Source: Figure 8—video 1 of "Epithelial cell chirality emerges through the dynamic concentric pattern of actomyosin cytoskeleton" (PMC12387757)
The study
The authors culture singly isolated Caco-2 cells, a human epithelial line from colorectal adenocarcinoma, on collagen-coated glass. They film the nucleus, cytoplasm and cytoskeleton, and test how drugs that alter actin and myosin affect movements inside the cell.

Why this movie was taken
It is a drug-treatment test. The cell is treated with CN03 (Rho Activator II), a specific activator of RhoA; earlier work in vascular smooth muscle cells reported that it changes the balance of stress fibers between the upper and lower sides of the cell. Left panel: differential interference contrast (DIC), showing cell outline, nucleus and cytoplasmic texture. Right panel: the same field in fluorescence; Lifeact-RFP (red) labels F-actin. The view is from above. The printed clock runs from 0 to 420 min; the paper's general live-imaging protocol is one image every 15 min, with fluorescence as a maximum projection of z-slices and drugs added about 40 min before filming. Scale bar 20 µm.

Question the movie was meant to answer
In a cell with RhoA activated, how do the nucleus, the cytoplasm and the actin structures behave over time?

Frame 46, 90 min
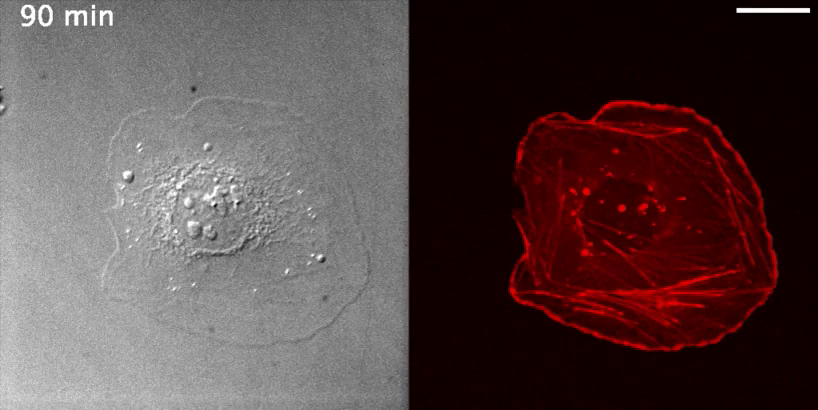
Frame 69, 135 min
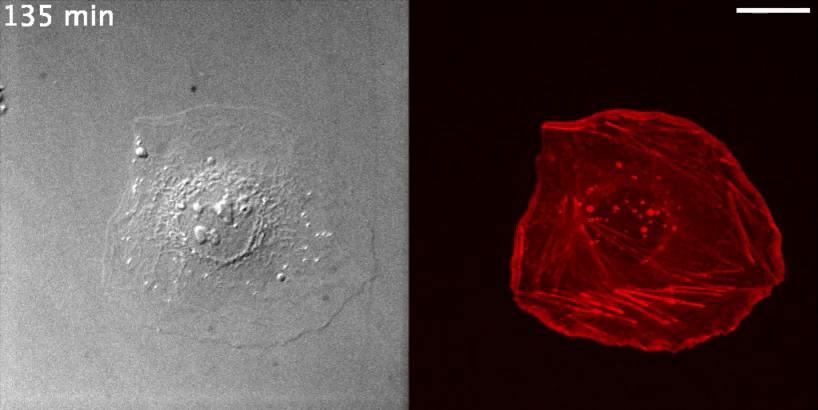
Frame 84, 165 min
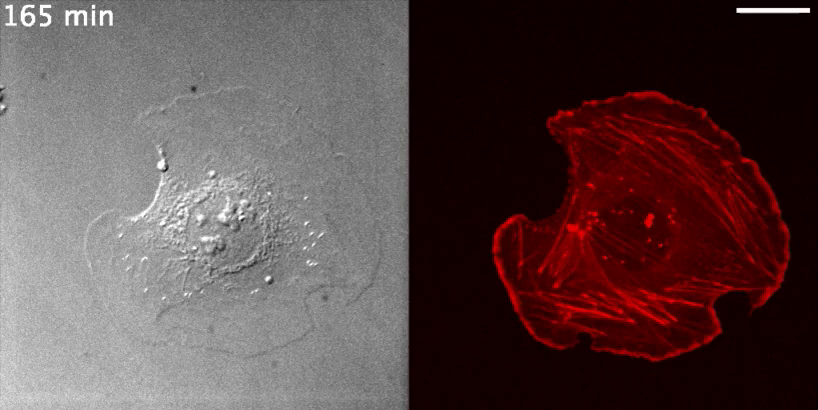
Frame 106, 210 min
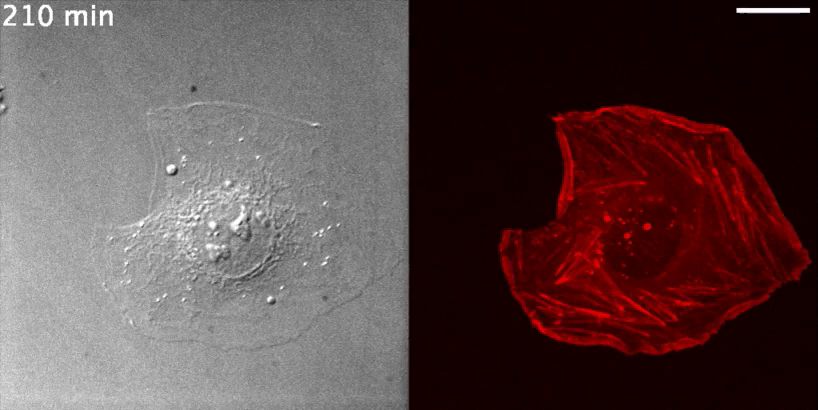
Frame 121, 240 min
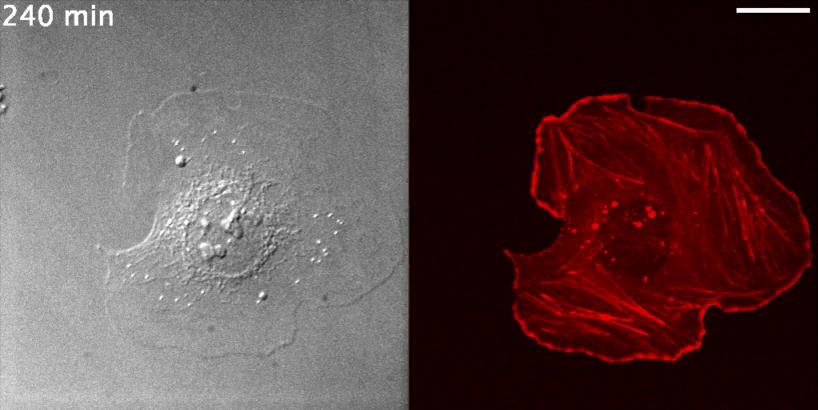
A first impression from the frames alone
The stress-fiber array may slowly orbit the nucleus clockwise, instead of only turning in place. Seen: the dominant array is close to horizontal along the upper margin at 75-90 min. It is oblique over the upper lobe-side shoulder at 135-180 min, nearly upright beside the nucleus at 285 min, leaning the other way at 345-390 min, and shallow below and beside the nucleus at 420 min. At most stages it lies roughly tangential to the nucleus. The lower-margin bundles also tilt clockwise between 90 and 240 min. In DIC, one vesicle moves from the lobe side to below the nucleus, mostly by 285 min. Background: an untreated cell in this study rotates its nucleus clockwise. Inference: RhoA activation may leave a chiral drive of the same handedness running in the actin at a much lower speed (roughly 20-30 degrees per hour) while uncoupling or pinning the nucleus, rather than abolishing rotation. Against it: the vesicle above the nucleus and a small vesicle group on the lobe side do not orbit, and fibers could be replaced rather than moved.

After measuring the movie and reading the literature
Fiber pattern turns; most fibers stay put
In the single filmed cell with RhoA switched on, the actin cables on one side change angle clockwise by about 105 degrees in five and a half hours, apparently more by replacement of cables than by cables travelling around the nucleus; the source paper already mentions a chiral motion in this movie.

The decisive tests are missing: there is one CN03 cell, sampled every 15 min in projection, with no speckles, adhesion label or second cell. What follows holds for that cell only.

The first reader proposed that after RhoA activation the stress-fiber array goes on orbiting a stalled nucleus, clockwise. Part of this is there. The nucleus ends 8 degrees from where it started after 7 h, with excursions to 16 degrees, and the stage does not drift. On the lobe side above the nucleus the dominant fiber angle advances from 33 to 138 degrees between 90 and 420 min, at 18 degrees per hour, in 18 of 22 steps. Only 2 of 8 overlapping sectors turn steadily, and one of those has weak alignment; five have zero or slightly negative slopes.

A sustained orbit is not supported. In its favour, the array cluster shifts 64 degrees clockwise around the nucleus between 135 and 240 min, perhaps partly by a change of bundles. Afterwards it falls back, and its distance from the nuclear centre drops from about 20-30 um to 1-2 um. It ends as a chord across the nucleus. Local patch motion is near zero and slightly counter-clockwise. Vesicles move by +94, +21 and -15 degrees, so the cytoplasm does not circulate as one.

The angle seems to change mainly by replacement. Most bundles coincide in successive images while others appear steeper and some vanish. Persisting ridges in the upper-right turn about 1 degree per hour, not different from zero, against about 20 for all ridges; gained ridges lie about 10 degrees clockwise of lost ones in 16 of 22 intervals. Synthetic rotation is recovered by both tests, fully or by 65-80%.

Several results weaken this. Cell-wide, persisting ridges do turn clockwise, at 1.6 degrees per hour. The gained-minus-lost offset is not significant for the whole cell, is near zero below the nucleus, and is not independent of the angle trend. Both tests favour slow fibers. Real tilting is visible late. Turning in place therefore stays possible. The untreated cell showed no sector trend, but the test worked poorly there. Cause and handedness are untested: reshaping of the cell edge could set the direction.

The paper already states, from this movie, that bundles become chordal and show chiral motion of unknown mechanism; Figure 8C shows the fixed chords. Chiral swirling ending in parallel fibers is known in fibroblasts, where the nucleus follows. What is left as new is a rate, evidence against a sustained orbit, and a hint of turnover in one cell.

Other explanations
R1. Coherent clockwise orbit with an uncoupled nucleus (reader), about 7%. For: angle trend, array position shift of 64 deg at 135-240 min, one vesicle +94 deg. Against: the shift stops and partly reverses, offset falls to 1-2 um, patch orbit near zero or slightly counter-clockwise, five of eight sectors without clockwise slope, upper vesicle opposite.
R2. The same fibers physically turn in place and 15-min sampling misses it, about 20%. For: persistent ridges turn slightly clockwise, late tilting is visible, the tests favour slow fibers. Against: size under a tenth of the ensemble rate in the upper-right; synthetic turns of this size are detected.
R3. Artefact or mixture too ambiguous to assign, about 3%: drift and repeated frames excluded.
Separate question, cause of direction: intrinsic handedness versus fibers following edge retraction and re-spreading (large bays at 165-300 min). About even; 18 of 22 steps in one cell are not independent trials of handedness.

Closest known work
Nearest: PMC12387757 (source, opened, passages): same movie, chordal rearrangement and chiral motion stated. Left as new: a rate, the evidence against a sustained orbit, and a suggestion of turnover. 
PMC6432717 (opened, passages): fibroblast radial fibers tilt, swirl counter-clockwise and end as parallel fibers; latrunculin A makes keratinocytes swirl clockwise; the nucleus follows. Same: chiral reorganisation in one cell. Differs: nucleus co-rotates, confined cells, no RhoA activator in the passages read. 
PMC9922260 (opened, passages): anticlockwise swirling ending in parallel stress fibers, reversible by drugs; differs in cell type and confinement. 
PMC6050267 (abstract only, not opened): stress fibers rolling as a wheel in keratocytes. 
PMC7596055 (abstract only, not opened): stress fibers in stretched epithelial cells.

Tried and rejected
A check array tracking locked onto wrong bundles (axes apparently swapped); redone in a check. A check cluster tracking is on other bundles at 90-120, 255-270, 345 and 375-390 min; those rows are not used. Patch matching stopped early in a check and printed nothing; completed in a check. Dust tracking in a check used a wrong position; fixed in a check. Cell-wide total angle (-6.7 deg/h [-42, 20]) is not interpretable since sectors differ. Left sectors in a check gave large totals (45 and 22 deg/h) with weak coherence; not relied on. Control ridge test recovered only 1.3-1.8 of 6 deg with 15-20% persistence in the data, so its null is weak. Nuclear bar position in the control was misread; cell centroid used instead.

